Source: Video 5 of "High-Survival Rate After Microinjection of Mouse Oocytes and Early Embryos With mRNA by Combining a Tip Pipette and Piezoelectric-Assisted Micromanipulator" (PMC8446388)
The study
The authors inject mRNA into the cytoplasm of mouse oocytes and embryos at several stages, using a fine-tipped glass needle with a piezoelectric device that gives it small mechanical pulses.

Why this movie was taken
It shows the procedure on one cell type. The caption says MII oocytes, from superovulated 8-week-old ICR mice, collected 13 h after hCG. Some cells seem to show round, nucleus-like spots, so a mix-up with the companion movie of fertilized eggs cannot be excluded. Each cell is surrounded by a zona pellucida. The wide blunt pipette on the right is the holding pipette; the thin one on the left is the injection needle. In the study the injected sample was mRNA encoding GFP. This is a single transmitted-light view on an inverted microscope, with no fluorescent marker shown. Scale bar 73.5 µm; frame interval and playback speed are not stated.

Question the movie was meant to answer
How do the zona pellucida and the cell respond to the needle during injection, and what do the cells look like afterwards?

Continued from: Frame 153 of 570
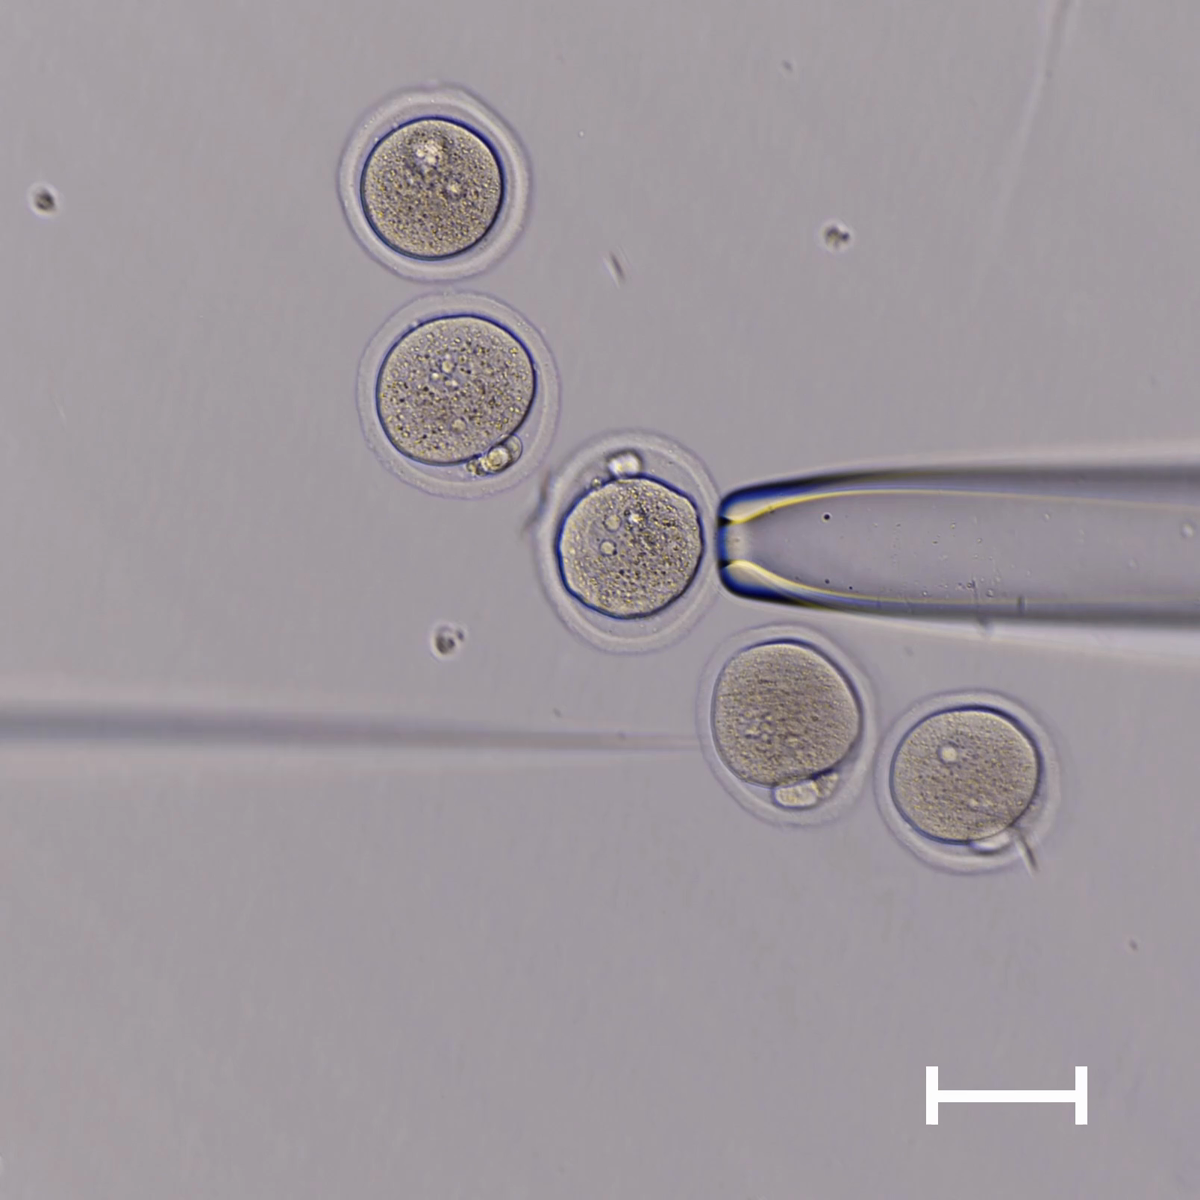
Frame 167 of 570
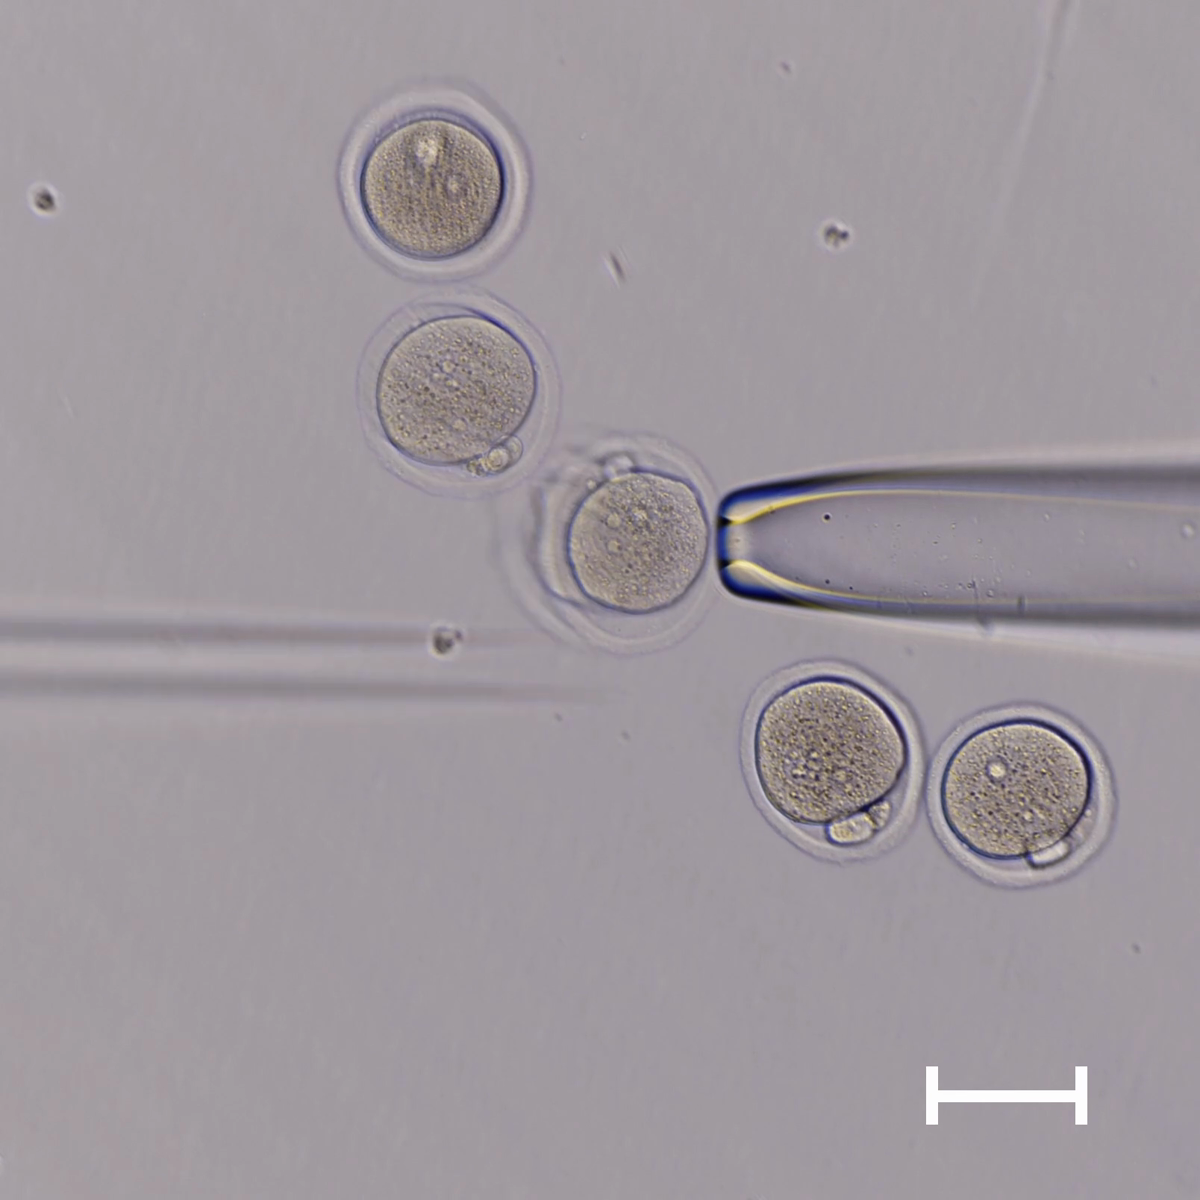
The third egg is being positioned rather than visibly injected. Its zona appears to take a brief, glancing touch from the needle low on the near side; the whole egg shifts a few micrometres toward the holding pipette, and the needle backs off. No lasting dent forms, probably because the off-centre force moves a loosely held egg before it can load the zona enough to fold. Its membrane still looks scalloped after that touch, with no obvious leakage, which supports the waviness being the egg's own state.

The needle then moves to the already handled pair, and both eggs end up about 25 µm farther off. Their polar bodies keep nearly the same orientation, so this push mainly slides rather than rolls them. Each stays round with granules contained, the second keeping its shallow hollow beneath its polar bodies. This extends their short-term survival, without showing mRNA uptake.

The third egg's doubled, smoother outline now reflects overlapping images as it moves, not membrane smoothing or zona separation.

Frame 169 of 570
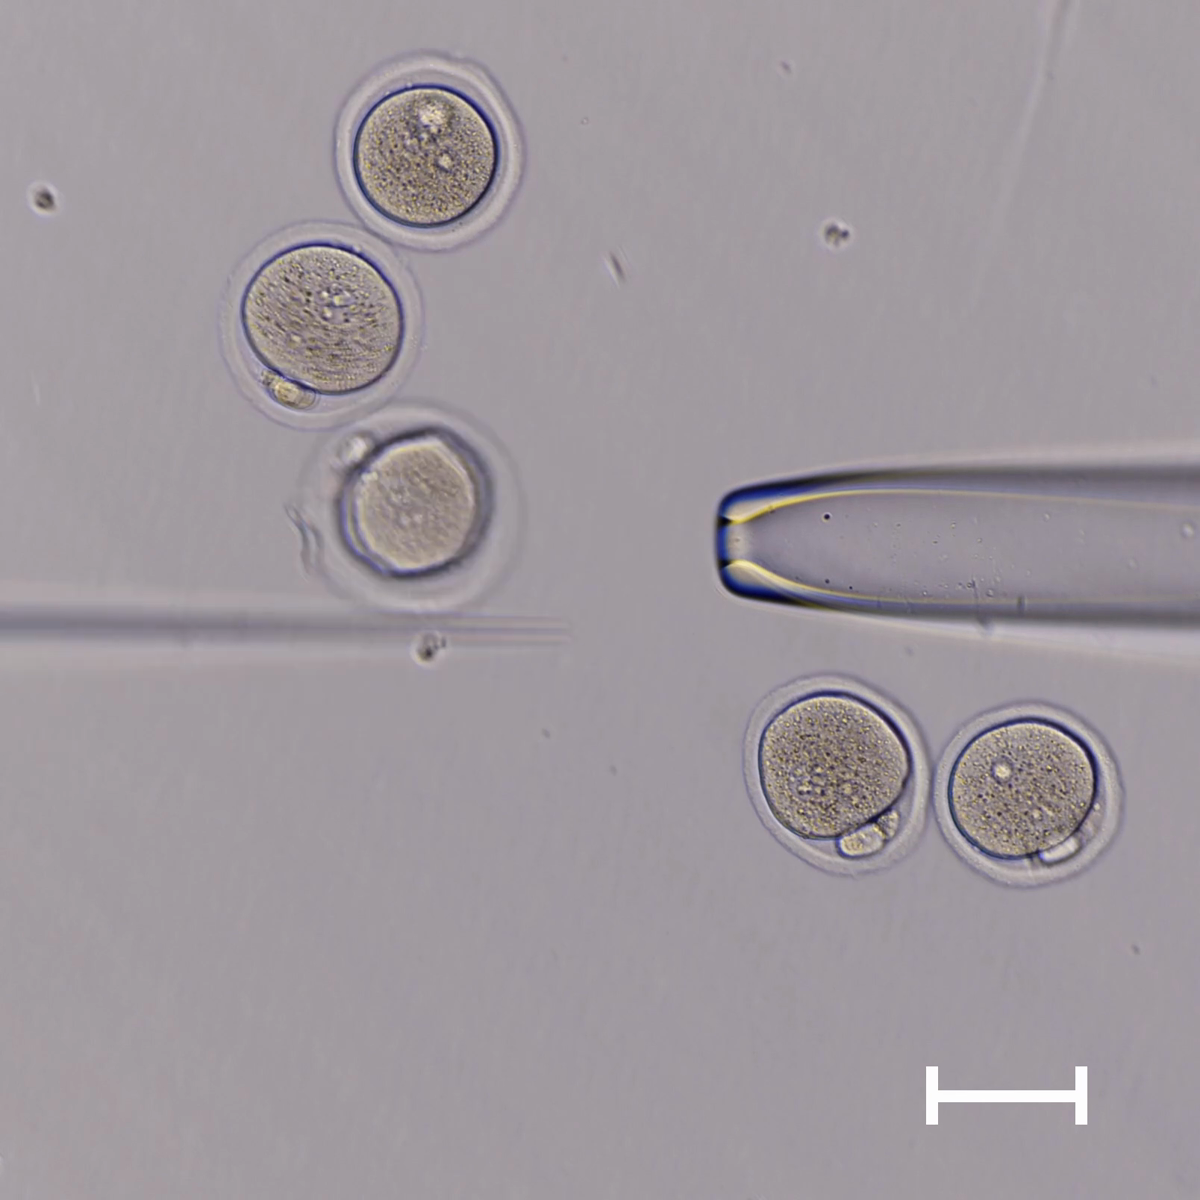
The third egg is being carried off the holding pipette instead of injected. It travels about 110 µm toward the needle side with no fixed dent or leak, and a neighbour ahead of it is displaced about 75 µm and turned so that its polar body swings through roughly 55°. An egg further along shifts only about 15 µm. No needle tip is visible behind the third egg, so a puff of medium from the holding pipette is a likely driver, although a drag by the needle alongside is possible. The zonae take any egg-to-egg contact as elastic, fluid-cushioned shells, so the eggs roll and slide without visible flattening.

The third egg's bright interior now looks smaller, with a thick dark rim; this fits lifting out of focus, not shrinkage. Its outline stays faintly angular, so its uneven surface probably persists. The two handled eggs shift only a few micrometres and remain round and intact, without showing mRNA uptake.

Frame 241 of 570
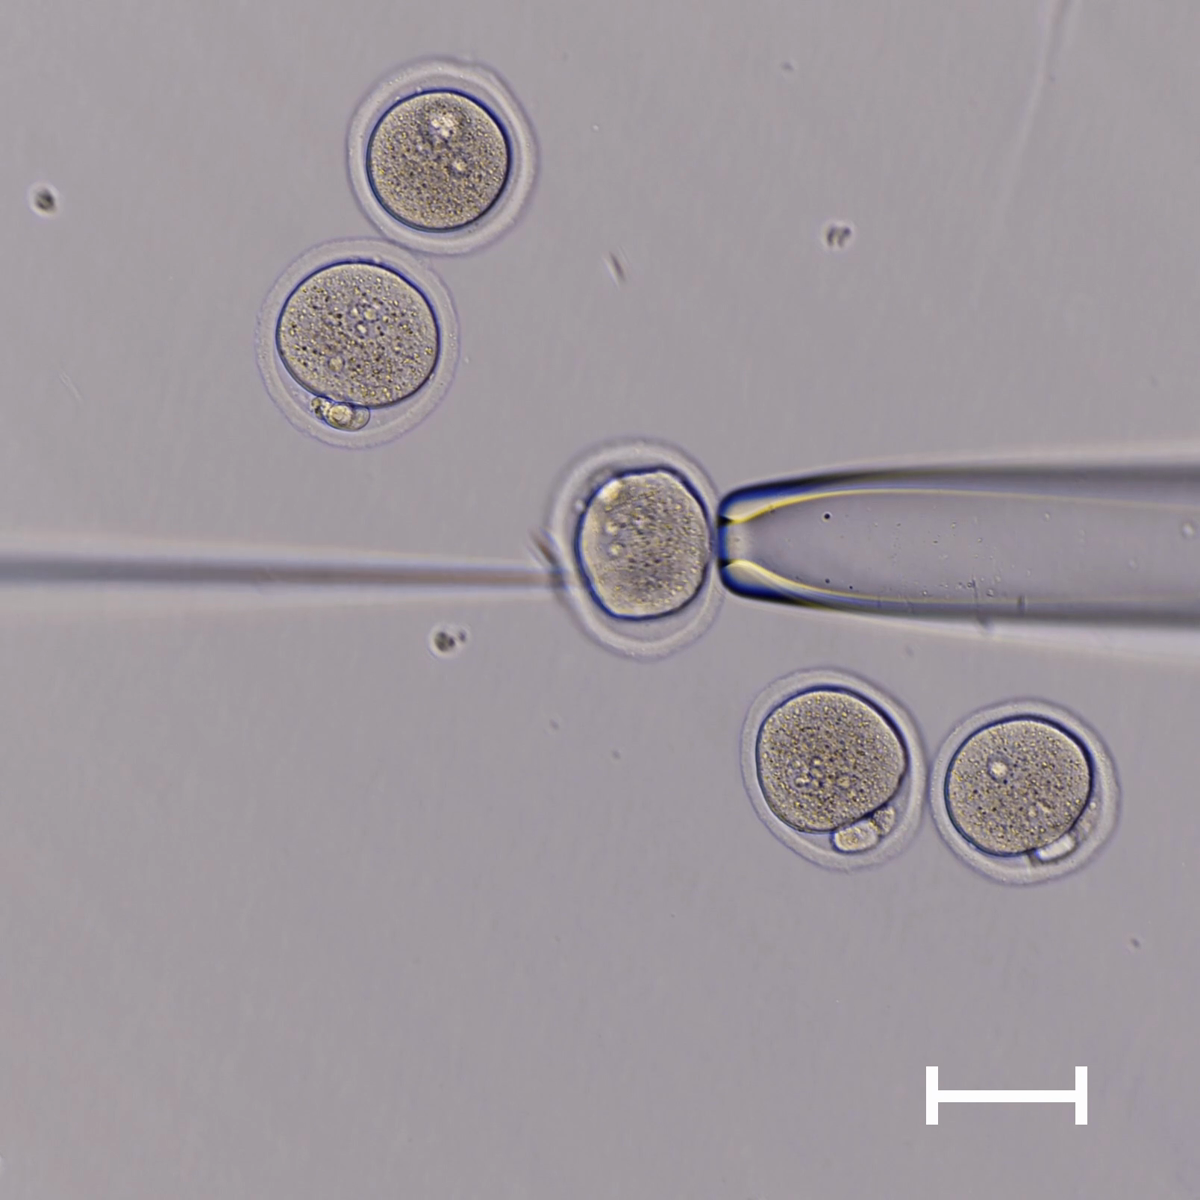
The third egg is dented twice, and during the second dent it probably receives fluid before recoiling. It returned to the holding pipette, so the earlier move away was repositioning. The needle rested against its zona with little change in shape, then pushed the membrane concave, let it recoil almost fully, and pushed again from about frame 220. The wide perivitelline space makes the layers separable here: the needle crosses the zona's line, with a fibre stuck to the coat at that point, and the dent is carried mainly by the membrane beneath. This suggests that the zona was bored or sharply folded at the tip; no clean hole is visible.

The second dent stays steady until about frame 237. A darker patch about 10 µm wide then appears roughly 20 µm beyond the dented membrane, in line with the needle, and the concave membrane eases outward while the needle is still there. A piezo break of the stretched membrane, releasing its tension and letting fluid in, would give both changes together; a slight pull-back of the needle could explain the easing but not the patch.

The egg has sprung back to about 63 by 72 µm. Granules remain contained and the polar body is present, with no obvious leakage. The slightly angular surface was there before contact, so it is not needle damage.

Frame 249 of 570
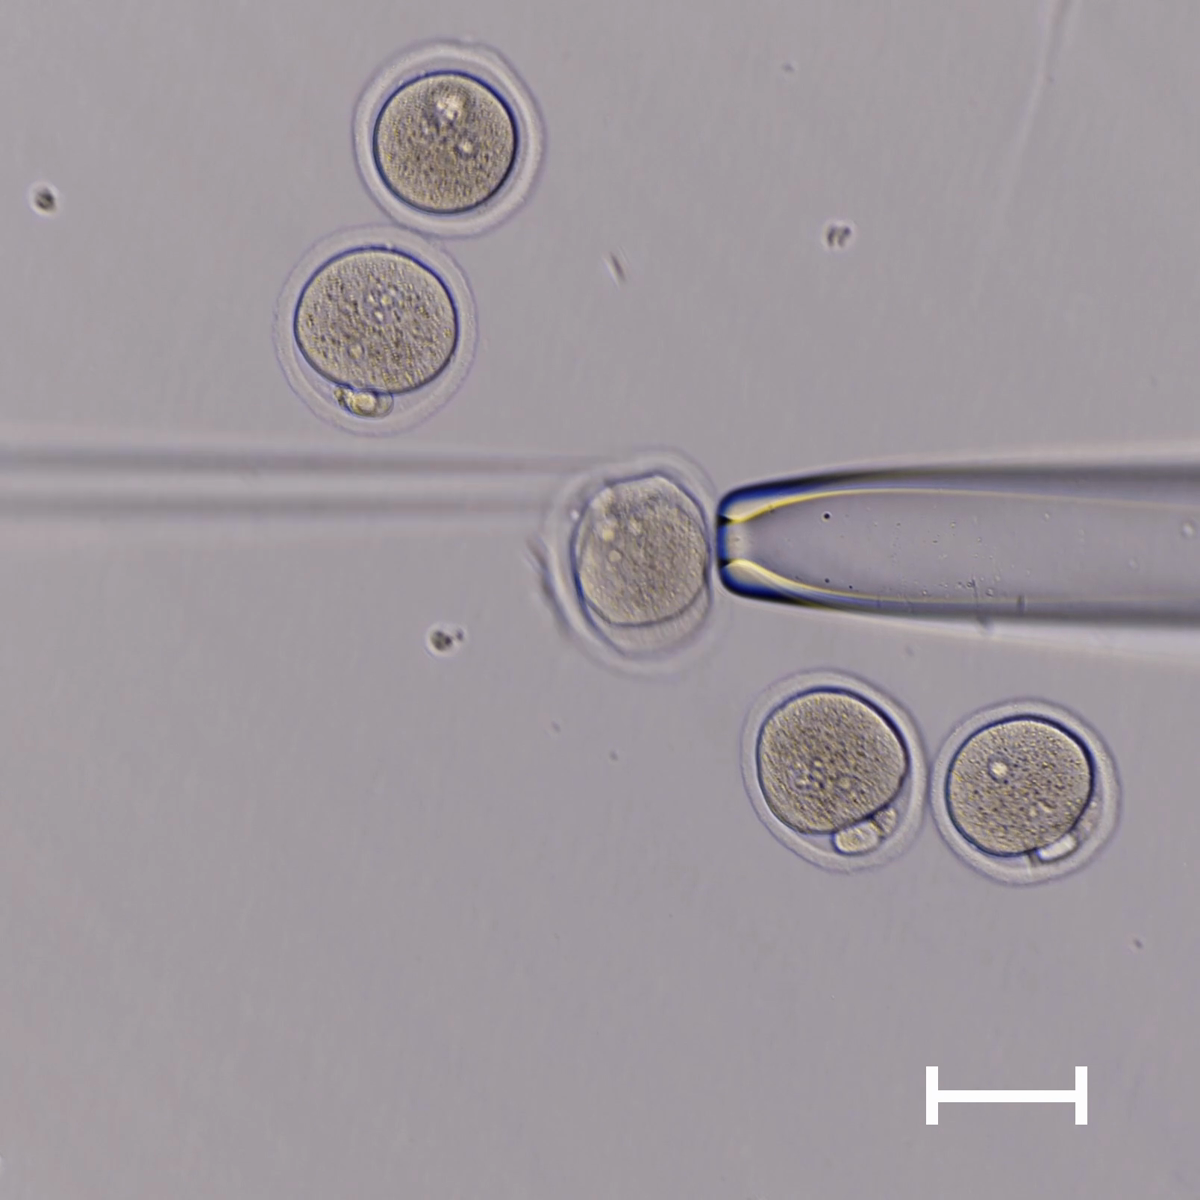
The third egg has tolerated its dent and the probable injection: as the needle withdraws, its surface rounds slightly and the zona stays closed around it, with no strand of cytoplasm following the tip and no visible leak. The fibre remains stuck to the zona after the needle leaves, so it moves with the coat and not with the tip. This fits a small puncture that sealed quickly, with elastic recoil closing the dent; that mRNA entered remains unproven.

The needle then sweeps past the two neighbours that have not been needled, which slide about 10 µm together without turning much. Their zonae probably take this sideways push, leaving the eggs round.

Next the needle comes against the third egg's flank. The egg shifts about 5 µm, and the fibre moves somewhat farther, suggesting a slight roll against the holding pipette, probably to turn or release it. Its doubled lower border and pale interior come from overlapping images of a moving egg, not membrane detachment or lysis. The two earlier handled eggs stay intact.

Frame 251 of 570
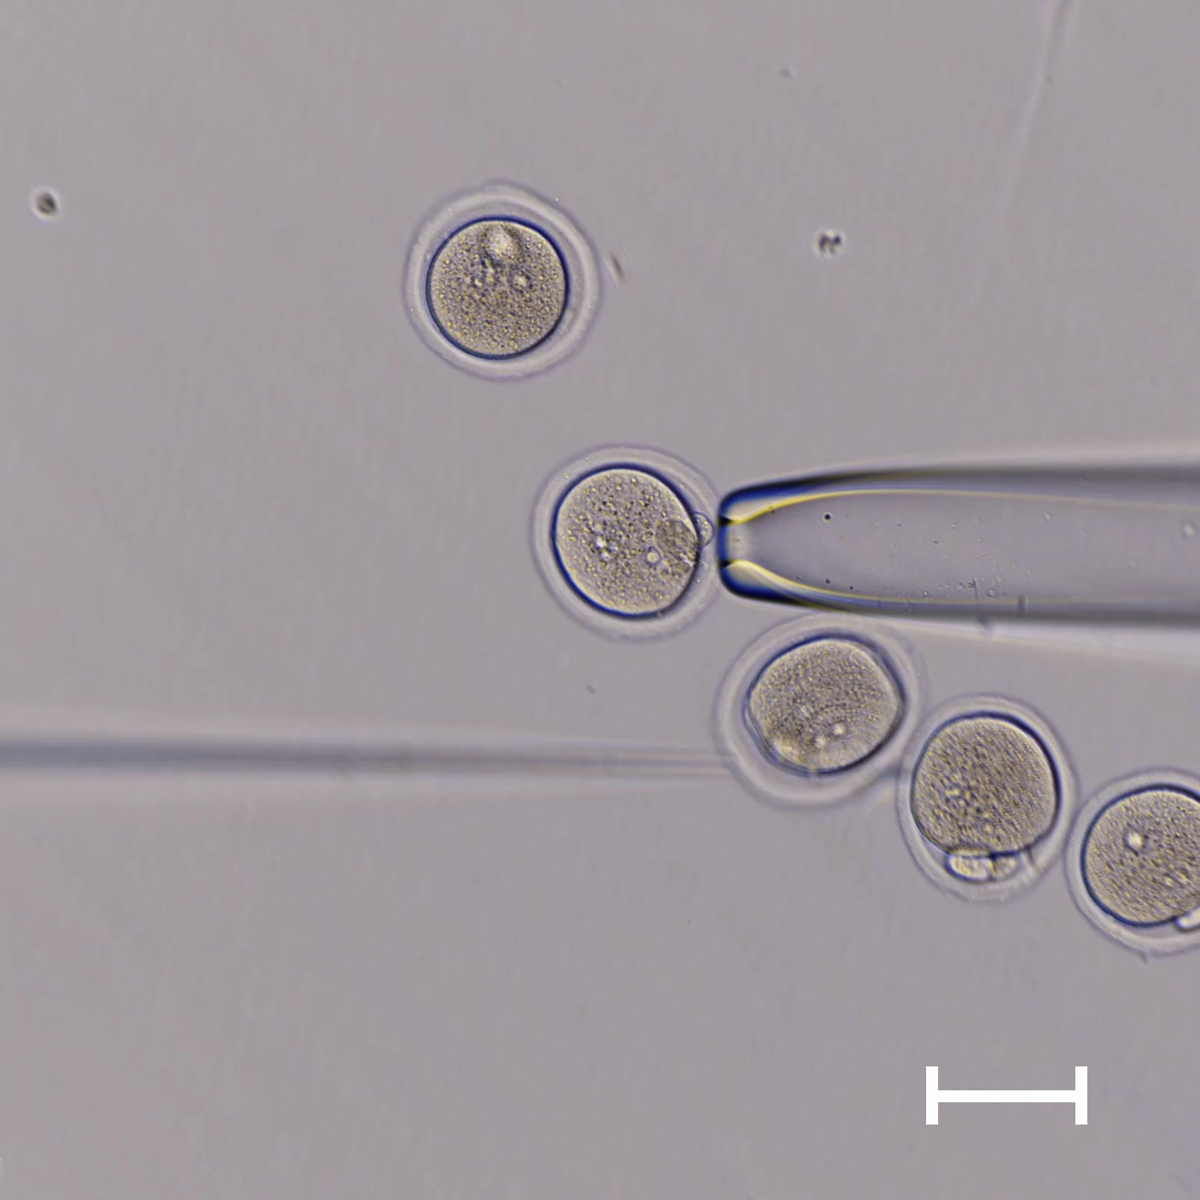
The third egg has been cleared to join the two handled eggs, and a fourth, not yet needled, takes its place. The third egg now lies about 110 µm away with the needle tip at its zona, so the needle probably pushed it there. Its clear bodies have swung to the opposite side of the egg, indicating a large roll, and the fibre is no longer visible on its coat, either rubbed off or turned out of focus. Its membrane has a single continuous, still angular border enclosing the granules, which supports intactness after the dent, though not mRNA delivery. The first two eggs, each about 75 µm farther along, also stay intact.

The fourth egg looked oval beside its polar body but now looks nearly round, probably because it has rolled and shows another face. A granular patch and small vesicle at its pipette-side edge are probably polar bodies partly overlying it, rather than a new nucleus. Its several clear bodies keep fertilization possible.

